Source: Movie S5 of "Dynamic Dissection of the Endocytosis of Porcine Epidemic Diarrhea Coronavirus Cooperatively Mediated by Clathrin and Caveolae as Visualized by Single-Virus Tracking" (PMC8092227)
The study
The authors follow single fluorescent PEDV particles in living Vero CCL81 (monkey kidney) cells expressing tagged host proteins, to study how the virus enters cells and what happens to it afterwards.

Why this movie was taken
It is part of the work on virus particles and endosomes. Three separate recordings are shown side by side. Red in all panels is PEDV, its envelope labelled with the dye DiD. (a, left) green: Cla-EGFP, clathrin; white: Rab5-mCherry, early endosomes. (b, middle) green: Cav1-mKO2, caveolin-1 (caveolae); white: Rab5, early endosomes (the movie caption says Rab5-mCherry, a figure legend Rab5-EGFP). (c, right) green: Rab5-EGFP, early endosomes; white: Rab7-mCherry, late endosomes. In the tracking method, virus was added at 4 °C for 30 min, then cells were imaged at 37 °C. Images were deconvolved and Gaussian filtered. No clock or scale bar is visible in the supplied frames; frame interval is not stated.

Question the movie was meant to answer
How do the red particles move over time, and does their overlap with green or white signal change in each panel?

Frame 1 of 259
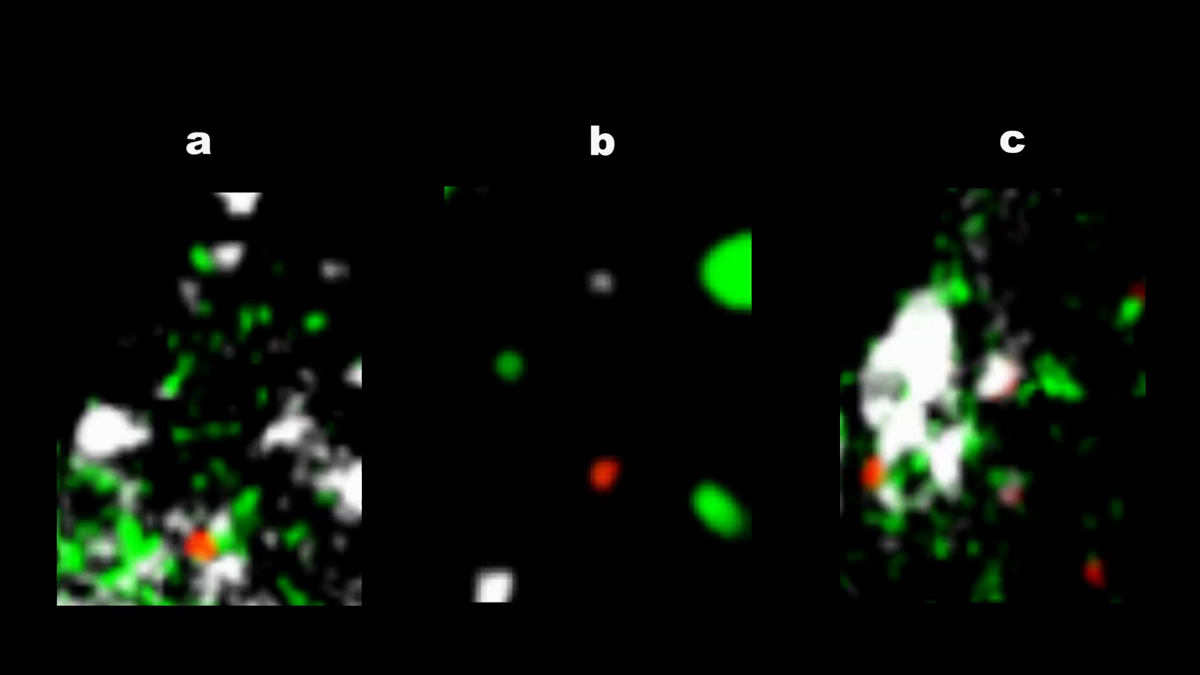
PEDV is an enveloped coronavirus that must deliver its genome into the cytoplasm, and these Vero cells offer it several endocytic routes. Clathrin coats bend membrane into pits that pinch off and uncoat within about a minute in other cells; caveolin-1 supports more stable caveolae. Either route can feed Rab5 early endosomes, which mature as Rab5 is exchanged for Rab7, while the lumen acidifies and proteases become active. The recordings test whether single DiD-labelled particles meet these compartments in that order. DiD follows the viral envelope, so it cannot by itself show that the genome has escaped.

The three cells catch PEDV at different points. In a, the particle lies in a crowded clathrin- and Rab5-rich region and partly overlaps clathrin at its edge, which fits a coated pit or vesicle, though in such density the contact may be chance. In b, the particle is separate from both caveolin-1 and Rab5, so it is probably still outside these carriers. In c, one particle coincides with a compact Rab7 compartment, suggesting it has already reached a late endosome; another abuts the large Rab7 cluster, and others lie away from it. Whether any of these pairs are truly joined depends on whether they move together.

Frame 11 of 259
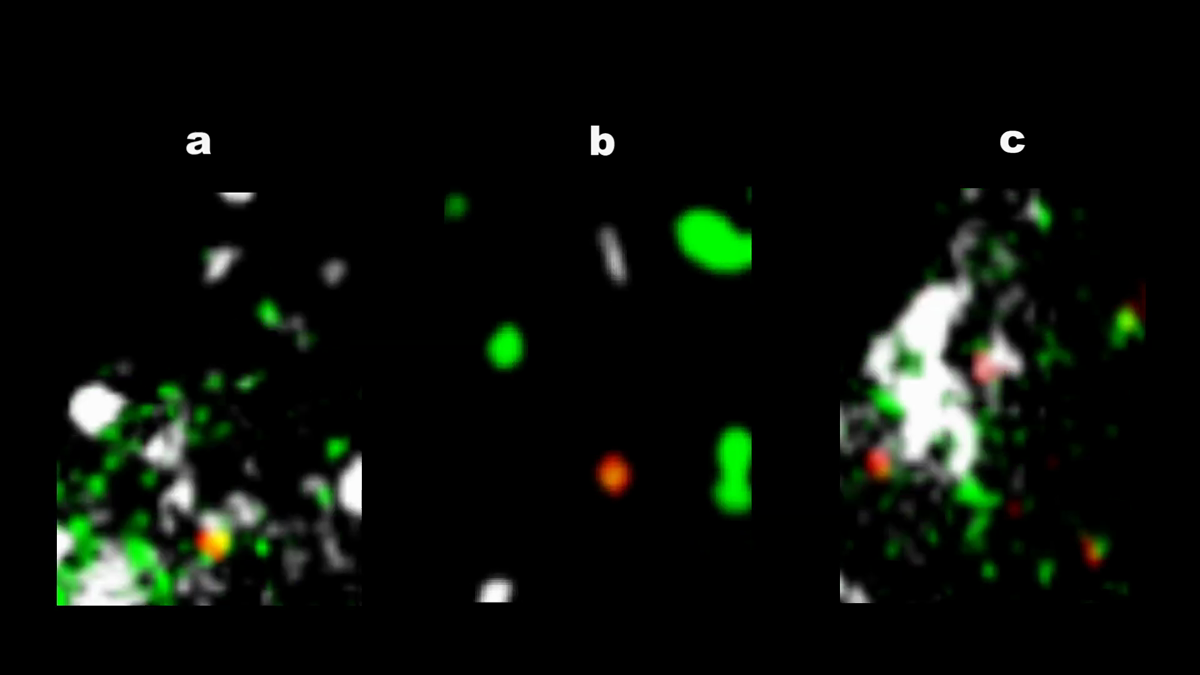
PEDV in a is now closely associated with clathrin: overlap that was confined to the particle's edge has spread over much of it, while the particle barely moves and the surrounding clathrin and Rab5 structures rearrange. This persistence makes a chance crossing less likely and fits a coat assembling around the virus. Rab5 touches the same spot, but contact alone does not show delivery to an early endosome.

In b, the stationary particle gains a weak caveolin-1 signal that varies in strength. No large caveolin structure travels to it, so caveolin may be gathering locally beneath the virus; Rab5 stays apart. The earlier separation from caveolin-1 therefore did not last.

In c, the virus and its small Rab7 compartment stay together but shift their relative positions, so they may be docked rather than one inside the other. Two outlying particles now overlap Rab5, one of them only in the latest frame, consistent with early endosome contact. Different particles thus occupy different stages; none has yet shown a Rab5-to-Rab7 handover.

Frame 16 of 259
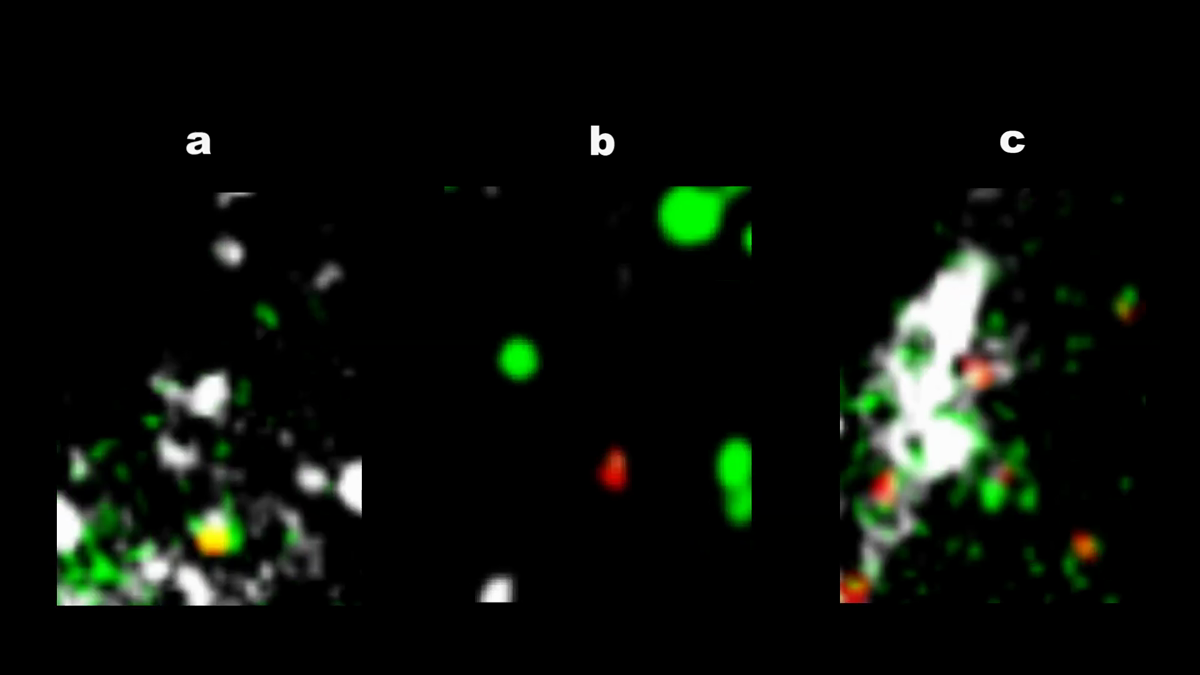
PEDV in a keeps its clathrin partner: overlap now covers most of the nearly stationary particle, and clathrin extends along one flank while neighbouring structures rearrange. That favours a real association, though a coated pit and a newly formed vesicle would look alike here. Rab5 still abuts the virus without clearly replacing clathrin.

In b, the particle stays put but loses most of its caveolin-1 signal, leaving only a trace at one edge. The gathering I suggested earlier is therefore not yet a stable caveolar coat; the signal may reflect transient contact or flicker.

In c, the large Rab7 cluster reshapes, with Rab5 seen along its margins and in its gaps, as where early and late endosomes meet; the brightest Rab7 would hide any Rab5 on the same membrane, so this does not show that the two are separate. The Rab7-associated virus now sits against this cluster, its own Rab7 patch less compact, so the two may be docking. One outlying particle overlaps Rab5 more fully and shifts slightly, strengthening the case for early endosome association; no handover is visible.

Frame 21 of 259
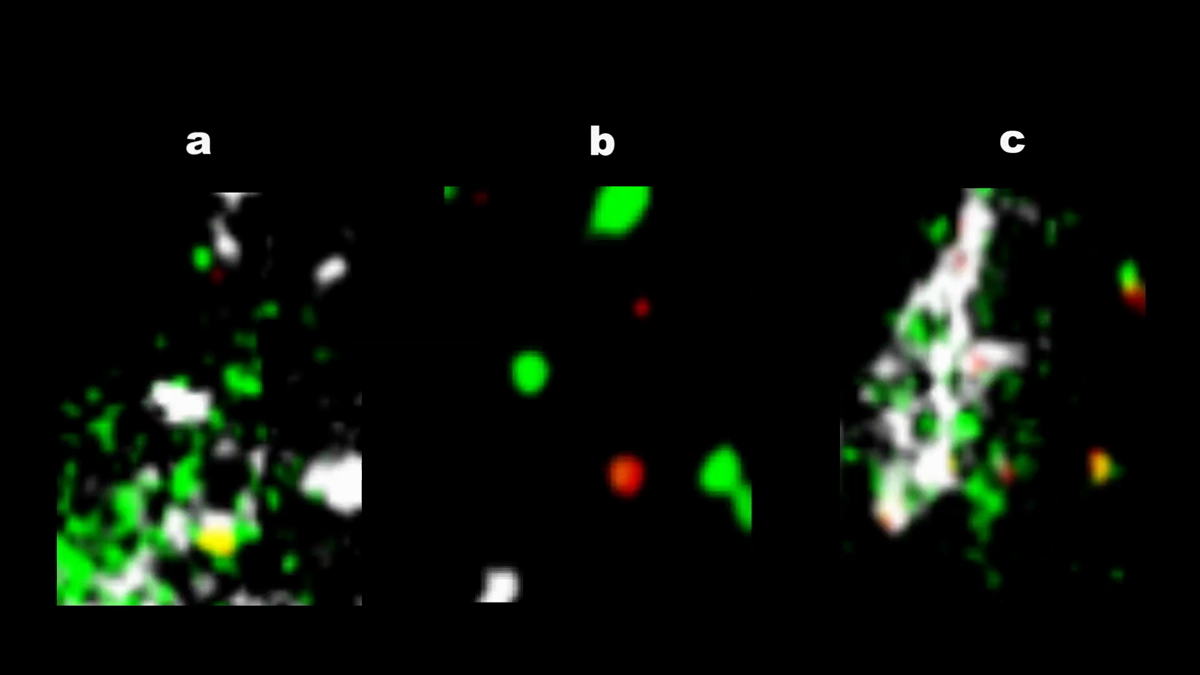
PEDV in a remains with clathrin, which now overlaps essentially the whole particle although the bright extension on its flank has shrunk. The pair has hardly moved while clathrin and Rab5 structures around it reorganise, favouring a shared structure over chance crossing. Rab5 still touches one side, so the virus may be near an early endosome, but clathrin has not given way to it.

In b, only a trace of caveolin-1 shows over the virus, no more than at the start, so no coat is building yet. The virus and one caveolin-1 body shift in a similar direction, but the other caveolin-1 body and the Rab5 endosome do not follow, so drift of the whole cell is an unlikely cause. A second, faint virus comes briefly into view away from either marker.

In c, the Rab7 network opens and interleaves with Rab5. A virus beside it now lies within a Rab7-rich arm, and another overlaps Rab7 at the network's tip, consistent with late endosome entry or docking. A Rab5-overlapping particle appears well away from the previous one; if they are the same virus, an early endosome is probably carrying it.

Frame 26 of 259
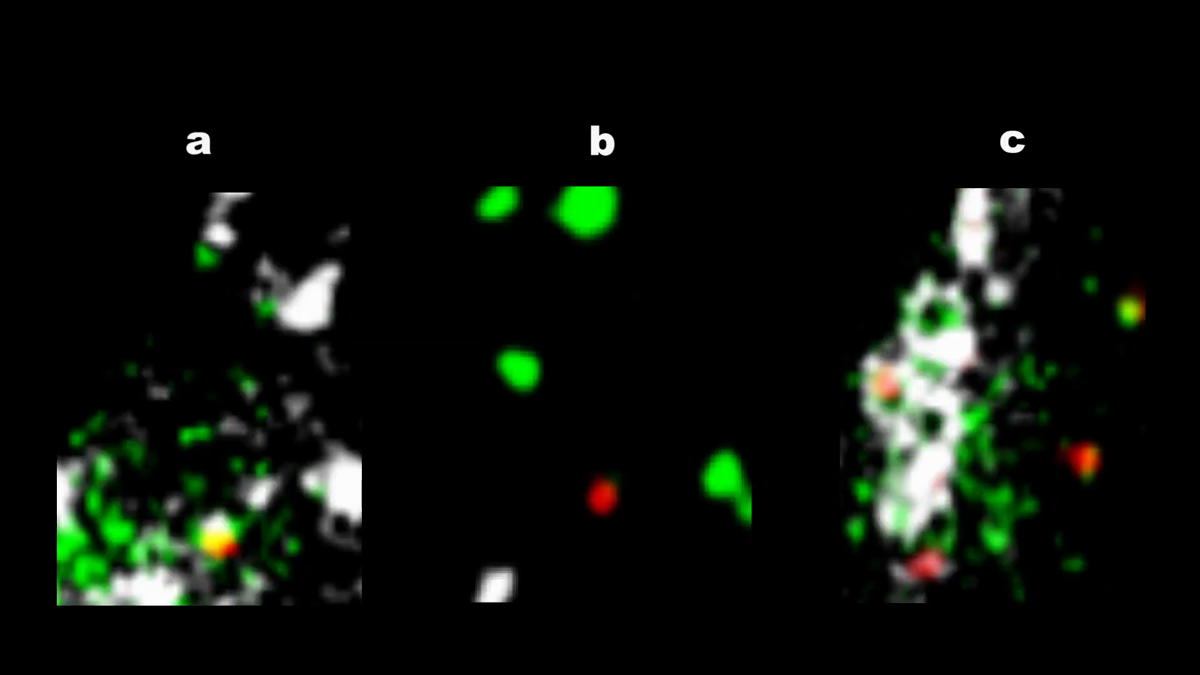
PEDV in b now moves independently: it takes a clear step while the caveolin-1 body to one side stays in place, so whole-field drift cannot explain this displacement. Its weak caveolin-1 signal is gone again, and it carries no Rab5, although the step brings it somewhat nearer a Rab5 endosome. It could be sliding on the membrane or travelling in an unlabelled carrier.

In a, the virus is still nearly stationary, but one edge is now free of clathrin. Rab5 keeps capping the opposite side while other Rab5 bodies relocate, making a docked early endosome more plausible. Partial uncoating is possible, but so is a small shift of virus within the shared structure.

In c, two viruses lie in Rab7-rich membrane, one at the cluster's flank and one in a patch near its end, while Rab5 lines openings in the network. Of the two outlying particles, one overlaps Rab5 more fully and the other less, without gaining Rab7. Loss of Rab5 alone is not maturation.

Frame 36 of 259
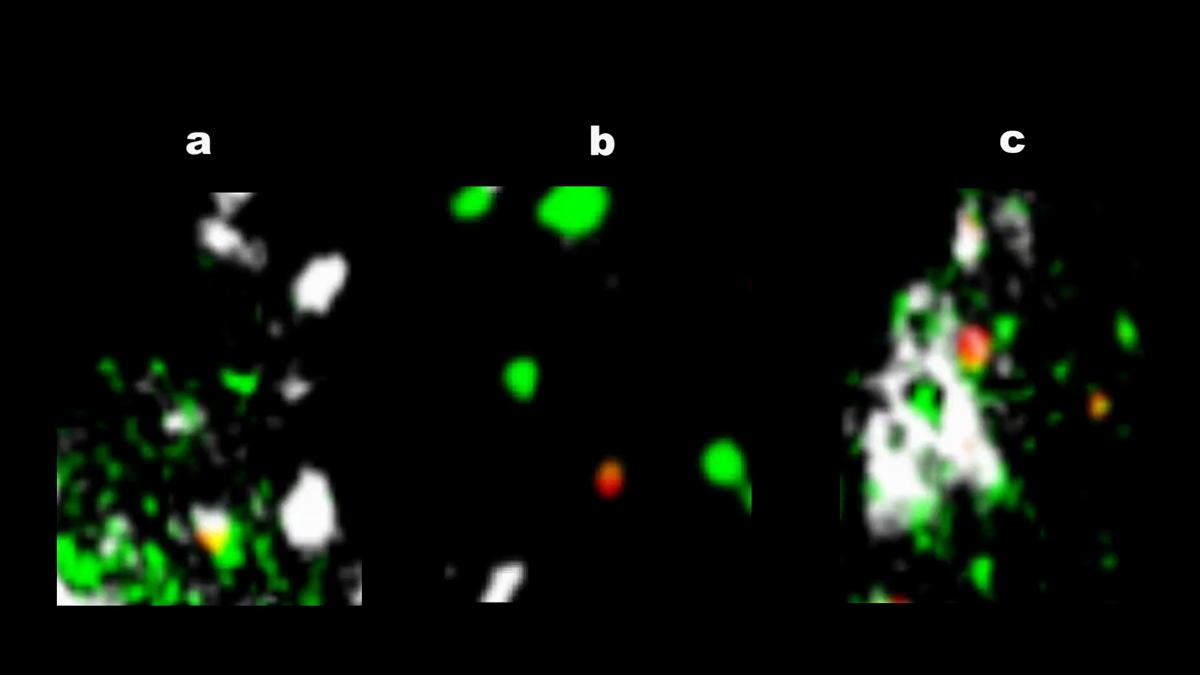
PEDV in c is now moving between the endosome populations. The virus on the Rab7 network's flank leaves, and a particle appears beside the upper Rab7 arm, edged by Rab5 but largely free of Rab7; next, one lies against the opposite side of the network, with Rab7 over its core and Rab5 at its rim. If these are one virus, a motile Rab5-bearing endosome may be docking with late endosomes, though the gaps leave identity uncertain. The earlier flank overlap may then have been docking rather than settled late endosome residence. The virus at the cluster's end drifts to the field edge. One outlying particle shifts with renewed Rab5 overlap; at the other, Rab5 remains but virus signal is lost, perhaps by separation or leaving focus, so this does not show fusion.

In a, the virus stays put beneath its Rab5 cap, and its clathrin-poor edge changes side. That favours rearrangement over progressive uncoating.

In b, the virus steps away from the Rab5 endosome, then pauses as weak caveolin-1 returns, again without a stable coat.

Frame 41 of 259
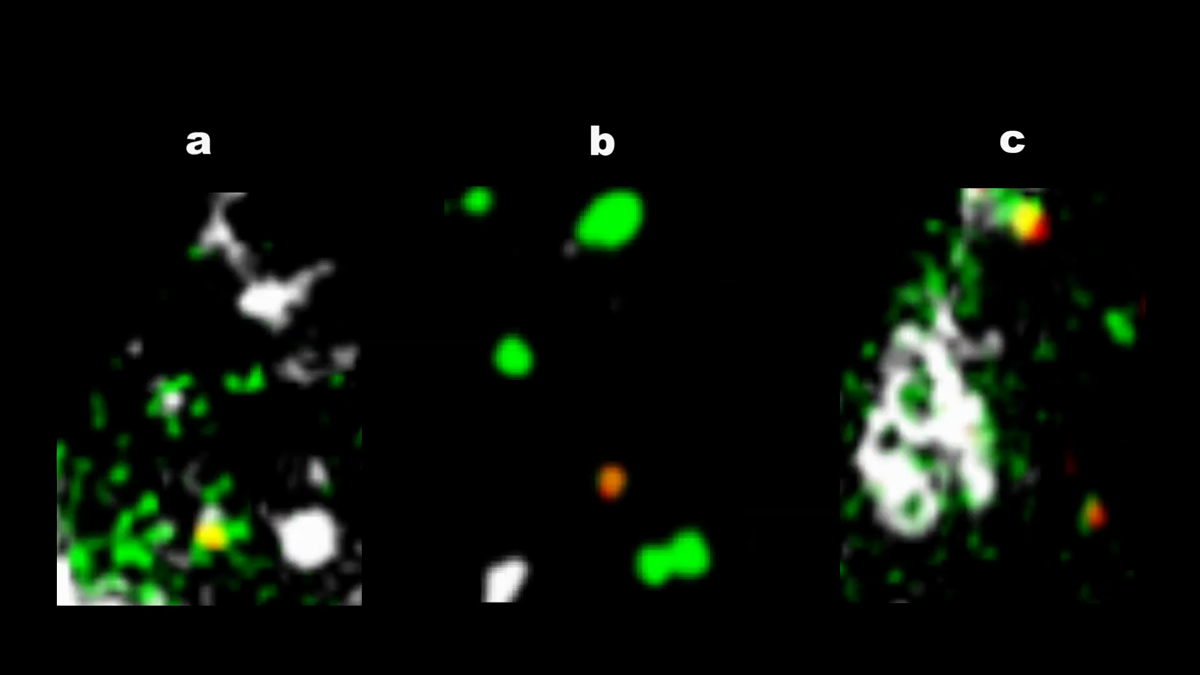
PEDV in c is still exchanging contacts with endosomes rather than settling in the late compartment. The virus that had Rab7 over its core beside the network is gone from there, and a particle at the network's outer tip now overlaps Rab5 strongly, with Rab7 only nearby. If they are the same virus, it travelled with an early endosome and its Rab7 contact was transient docking, but a virus in the Rab7 patch near that tip could also be the source. An outlying particle appears farther along the cell with Rab5 at its edge; joint movement would suggest transport in an early endosome. The Rab7 membranes form clearer rings around Rab5-containing gaps.

In a, clathrin again covers nearly the whole stationary virus while its Rab5 cap shrinks, arguing against steady uncoating or handover. A separate Rab5 endosome extends arms, probably tubules.

In b, the virus stays put as its caveolin-1 rises again and spreads from an edge over more of its core. Larger caveolin-1 bodies move independently, so this caveolin-1 is probably gathering at the virus rather than arriving with one of them.

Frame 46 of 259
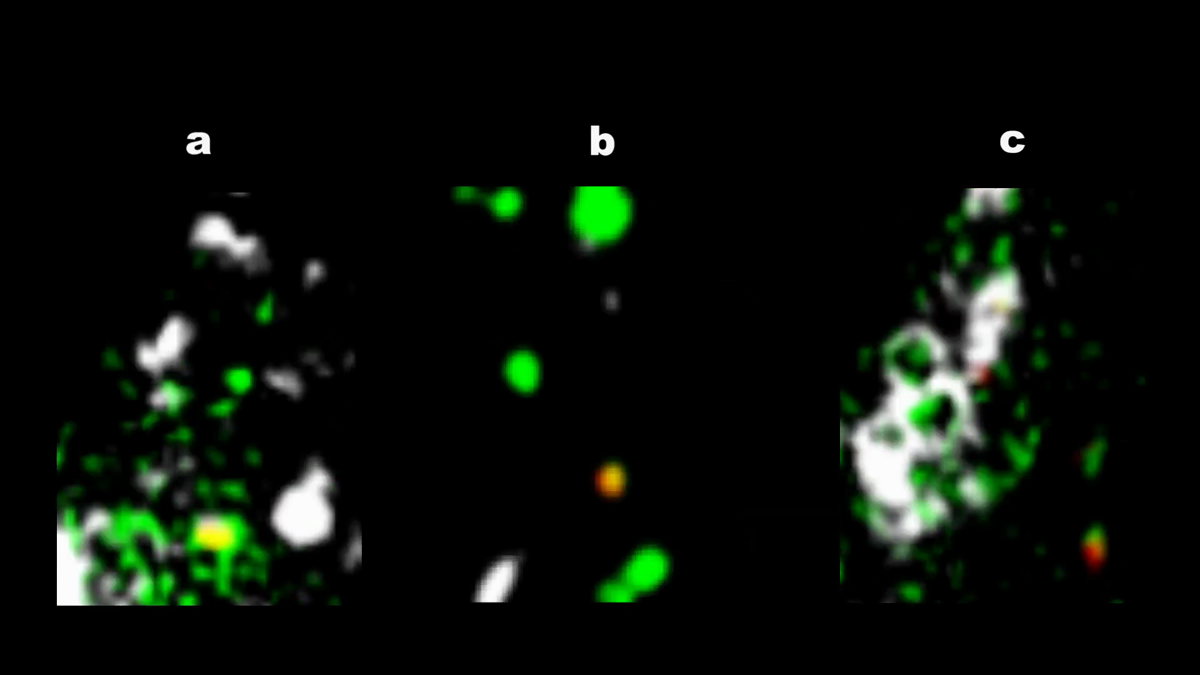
PEDV in c is again meeting late endosomes, while another virus appears to travel with Rab5. The outlying particle shifts along the cell with Rab5 still attached, although the Rab5 moves from its side to one end. This joint displacement is the support for early endosome transport that the last note lacked. The Rab5-rich virus at the network's tip is gone from there. An elongated Rab7 compartment now stands beside the network, with weak mixed virus and Rab5 signal inside it and a virus abutting its inner end. Either could be the missing virus, or the one faintly visible earlier in the Rab7 arm, so delivery is possible but not shown. The Rab7 rings still enclose Rab5.

In a, the virus keeps its clathrin and its place, and its Rab5 cap persists, dimmer but broader. Virus, clathrin and Rab5 have stayed in contact since the first image, so an early endosome may be held beside a clathrin-bearing structure without exchange. The Rab5 endosome with arms is no longer seen in that form.

In b, the stationary virus gains caveolin-1 once more, now over most of its area and slightly above any earlier level, still without Rab5. Three successive rises look more like gradual recruitment than flicker.

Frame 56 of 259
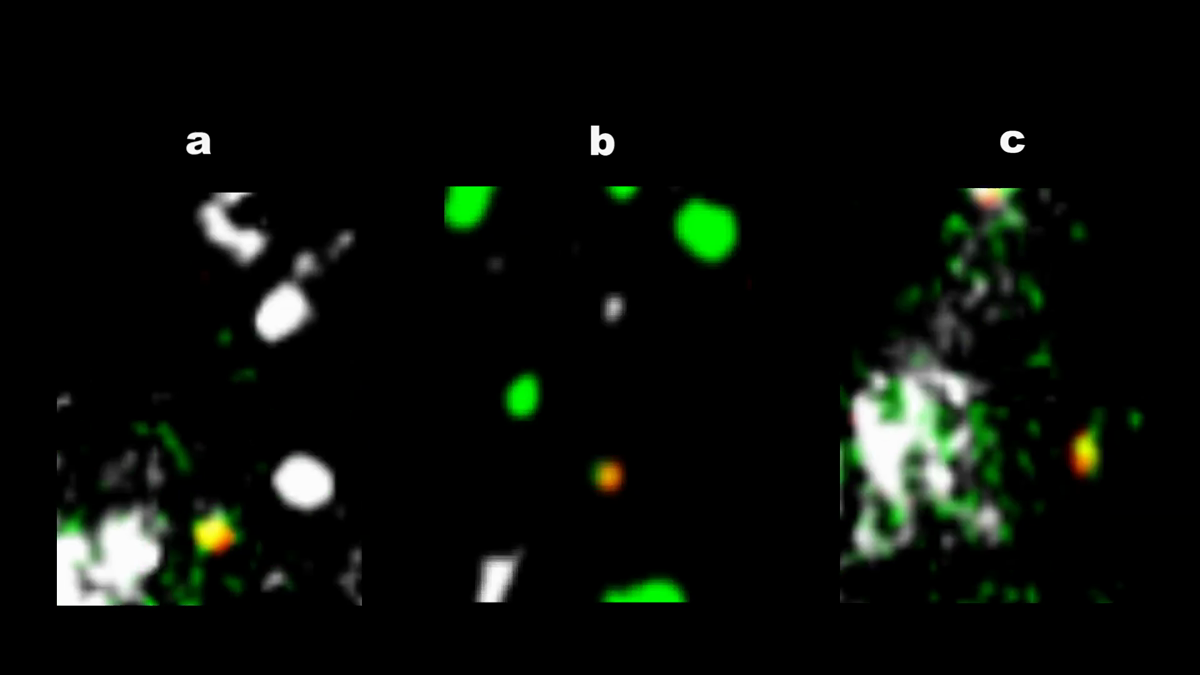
PEDV in c is now riding an early endosome that shuttles along the cell. The outlying virus reverses its last movement and goes back in two similar steps, farther than the slight same-direction shift of the main Rab7 cluster, so drift alone cannot explain it. Rab5 moves with it, shifting from one end to overlap much of the particle. Two-way travel suggests motor-driven transport, probably on microtubules, and no Rab7 joins it. A Rab7 compartment bearing virus appears farther out, toward the field edge, as the elongated one leaves the network. If they are the same, a late endosome carried virus outward. A Rab5-rich virus appears nearby, then a Rab7-overlapping one at the edge, but their identities are too uncertain to call this a handover.

In a, most surrounding clathrin fades or leaves focus, yet the nearly stationary virus keeps clathrin over most of its area. This argues strongly against chance overlap in a crowd. Its Rab5 cap shrinks to a faint remnant.

In b, the virus stays put and holds caveolin-1 over about half its area, without Rab5, while large caveolin-1 bodies rearrange elsewhere. The recruited caveolin-1 is now being kept rather than lost.

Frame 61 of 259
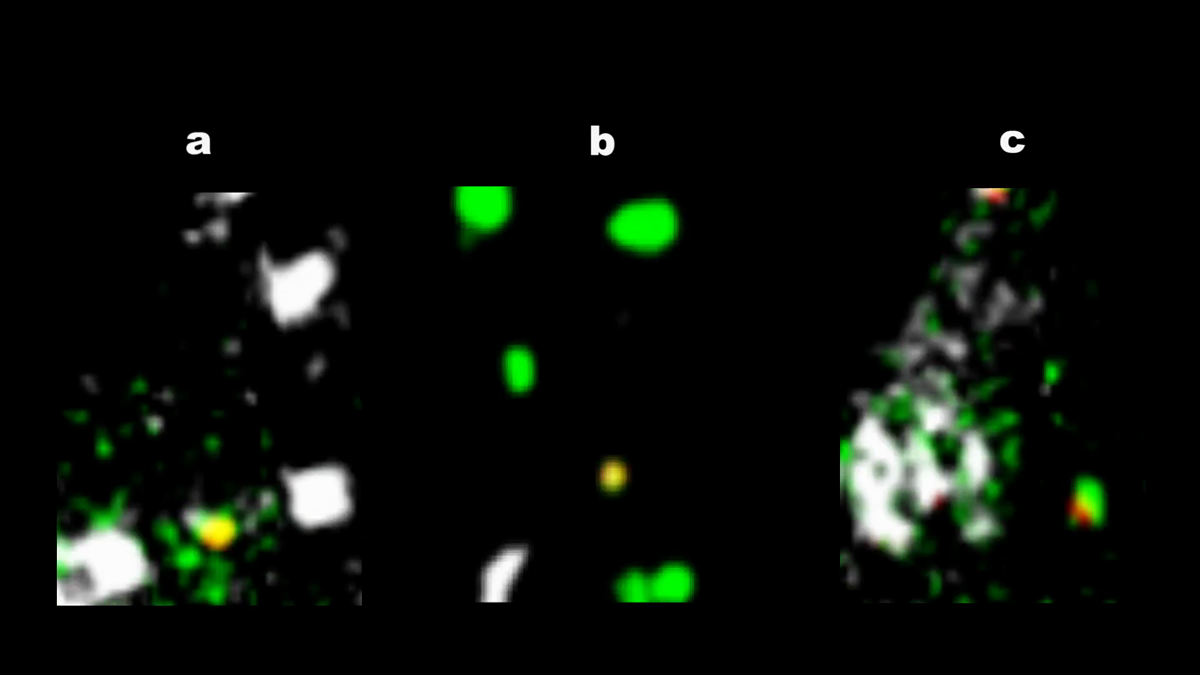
PEDV in c reverses direction again with its early endosome. The outlying virus goes back the way it came and Rab5 moves with it, but the Rab7 network shifts the same way by about half as much, so part of this step is movement of the cell or stage. Rab5 now covers only part of the virus and extends to one side, so the virus may sit off-centre in, or against, the endosome; an offset between sequentially captured channels could look similar during fast motion. It gains no Rab7. The virus at the field edge remains with Rab7. The Rab7 network reopens into rings around Rab5-lined gaps, with only a speck of virus signal at its margin, too weak to call delivery.

In a, clathrin covers nearly the whole stationary virus as small clathrin structures reappear around it. The Rab5 patch on one side partly recovers, again without replacing clathrin.

In b, the stationary virus's caveolin-1 reaches its highest level and covers almost all of it, completing a build-up over several images. This fits a caveola or caveolin-1 vesicle forming around the virus, though overlap cannot tell an open pit from a sealed one. Larger caveolin-1 bodies shift independently. The nearest small Rab5 endosome almost vanishes, and the trace of Rab5 on the virus is too weak to count as handover.

